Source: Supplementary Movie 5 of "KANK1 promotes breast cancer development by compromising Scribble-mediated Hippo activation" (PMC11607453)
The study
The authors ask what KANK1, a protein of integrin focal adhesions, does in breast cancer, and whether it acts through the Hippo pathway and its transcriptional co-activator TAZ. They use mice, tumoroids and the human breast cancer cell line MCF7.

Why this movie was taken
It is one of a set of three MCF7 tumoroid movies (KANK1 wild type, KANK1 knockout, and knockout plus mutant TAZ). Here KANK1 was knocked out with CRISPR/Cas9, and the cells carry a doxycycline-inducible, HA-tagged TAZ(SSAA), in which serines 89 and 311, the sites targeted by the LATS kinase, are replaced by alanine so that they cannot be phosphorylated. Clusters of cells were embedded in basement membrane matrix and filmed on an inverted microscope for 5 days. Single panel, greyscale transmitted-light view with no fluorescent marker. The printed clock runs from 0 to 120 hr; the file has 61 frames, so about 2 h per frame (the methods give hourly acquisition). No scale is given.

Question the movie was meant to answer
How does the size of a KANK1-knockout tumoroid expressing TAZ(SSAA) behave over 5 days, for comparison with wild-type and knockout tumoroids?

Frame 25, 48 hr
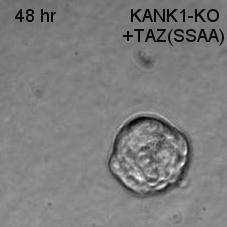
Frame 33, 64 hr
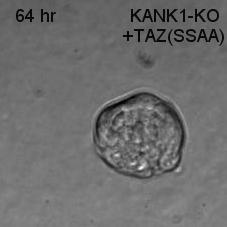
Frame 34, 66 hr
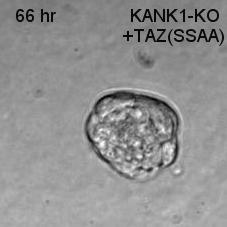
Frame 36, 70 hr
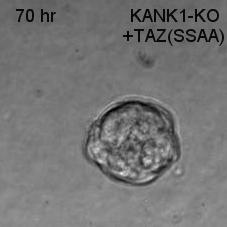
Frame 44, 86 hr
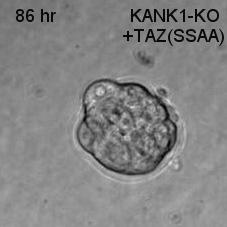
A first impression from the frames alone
An intact, non-invading tumoroid migrates most of its own width through the matrix, mainly in two bouts. Seen: after 48 hr the cluster leaves its starting place and ends about 0.8 of its final width away relative to matrix specks. Most travel falls at about 56-62 hr and again after about 98-104 hr, with weaker, partly reversing motion between. No strand or single cell leads. Known: MCF7 is usually considered weakly migratory, and the assay was designed to read size. The summary's companion comparison gives less travel in the wild-type and knockout movies. Inference: active TAZ may add motility as well as growth, although the greater size of the cluster or local gel variation could also explain it.

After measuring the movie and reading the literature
One tumour cell cluster crawls through its gel
In the one movie available, a compact breast cancer cell cluster carrying always-active TAZ moved about three quarters of its own final width through the gel in three days, more than any of the four single comparison clusters, but whether TAZ caused this is untested.

This is one cluster (1 of 1 with TAZ(SSAA)), and the tests that would tie its motion to TAZ cannot be run on these files: no second cluster, no uninduced control, no bead-loaded gel.

The cluster does travel, but the right landmarks are needed to show it. The most visible marks hold still to about a pixel, and the same kidney-shaped mark appears at other crop positions in other movies. They are dust in the optics. Small crisp dots move with the sample; for the first 48 h they shift together by about 20 px, so much of the early motion on screen is sample drift.

Against a far gel dot, the cluster goes 10 px in two days and 85 px in the next three, 0.76 of its final width. Its rear edge leaves the old site; lopsided growth could shift the centre by only about 15 px. The gel does not flow along with it: the dot behind is drawn in about 19 px, a side dot hardly moves, and rear debris is dragged about a third of the distance. That the cluster pulls on the gel is inferred; the dot ahead moved mostly sideways, and dot depth is unknown.

The timing was half right. A bout at about 52-62 h is real. The one placed at 98-104 h covers only about 4 px; motion resumes at 80-92 h and is strongest at 104-120 h (38 px). By then the cluster is lobed, has shed debris and has rounded cells bulging on its leading side, though no strand or escaping cell is seen.

None of four comparison clusters went as far for its width: 0.11 (MCF7 wild type), 0.38 (MCF7 knockout), about 0.24 and 0.28 (mouse tumours). Size alone explains this poorly, since the TAZ cluster already wandered about four times further than wild type over 24 h while similar in size. Against a TAZ effect, that early wandering gave little net travel, two-hour centroid steps differ little between movies, and the knockout cluster moved a third of its width without TAZ(SSAA). In gut organoids about one in ten migrates (PMC6514079), so a chance mover is at least as likely.

The paper measures area only; Supplementary Fig. 13b shows the displaced cluster without comment. Whole-organoid migration in Matrigel is published, and TAZ is said to promote breast cancer cell migration (abstract). What remains is one new example. The growth plot covers 16 clusters per condition; tracking their centres against gel dots would settle it.

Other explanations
1. Stage or sample drift (2% for the main travel): real in the first 48 h, but dot B then moves only (-2,-5) px while the cluster moves 85.
2. Gel flow carrying the cluster (8%): gel displacement is up to about 19 px at dots and about 32 px at debris touching the rear, with different directions. Flow confined to the cluster's depth is not excluded.
3. Lopsided growth (5%): radius grows about 15 px, so a pinned rear could shift the centre by only about 15 px, and the rear is not pinned.
4. Soft or degraded pocket, or crawling on a gel or plastic surface (25% as a contributor): no axial data; lobing after 96 h would fit reaching a surface.
5. Cluster-to-cluster variation unrelated to TAZ (about 60% for the difference between movies): one cluster shown of 16 measured; about one in ten gut organoids migrates.
6. Bigger size gives faster motion: disfavoured by the early comparison and the PyMT movies, not excluded with n = 1.

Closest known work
Nearest, opened: PMC6514079, chicken embryo intestinal organoids in Matrigel; about 10% move as whole bodies at 10-20 µm/h (144-458 µm per day), many others rotate. Same: epithelial bodies travelling through basement membrane gel, irregular in shape when moving. Differs: normal gut with myofibroblasts, different species, no TAZ. What is left as new: one human MCF7 example, with TAZ(SSAA) in a KANK1 knockout, and its uneven gel displacement.
PMC10875056 (opened in passages): MCF7 spheroids in collagen and agarose; gel bead displacement from expansion and cell migration out of spheroids. The passages read do not describe whole-spheroid travel; no TAZ link.
PMC4924672 (abstract only): states that TAZ overexpression promotes breast cancer cell migration and invasion; not whole-cluster travel.
PMC12859480 (abstract only): spheroid displacement in time courses can come from matrix detachment or experimental artefacts.

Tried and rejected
Using the obvious marks as matrix reference: rejected, they are optical dust shared by four movies. First segmentation included debris and halo; replaced by a larger opening. Tracker positions for A after frame 57, D and F before frame 25, debris E before frame 37, and several WT/KO dots near borders: rejected after viewing. A check failed with a code error and was rerun. PyMT values rest on one or two dots and coarser segmentation. Nine literature searches (keyword search of titles and abstracts) found no whole-cluster migration tied to TAZ.

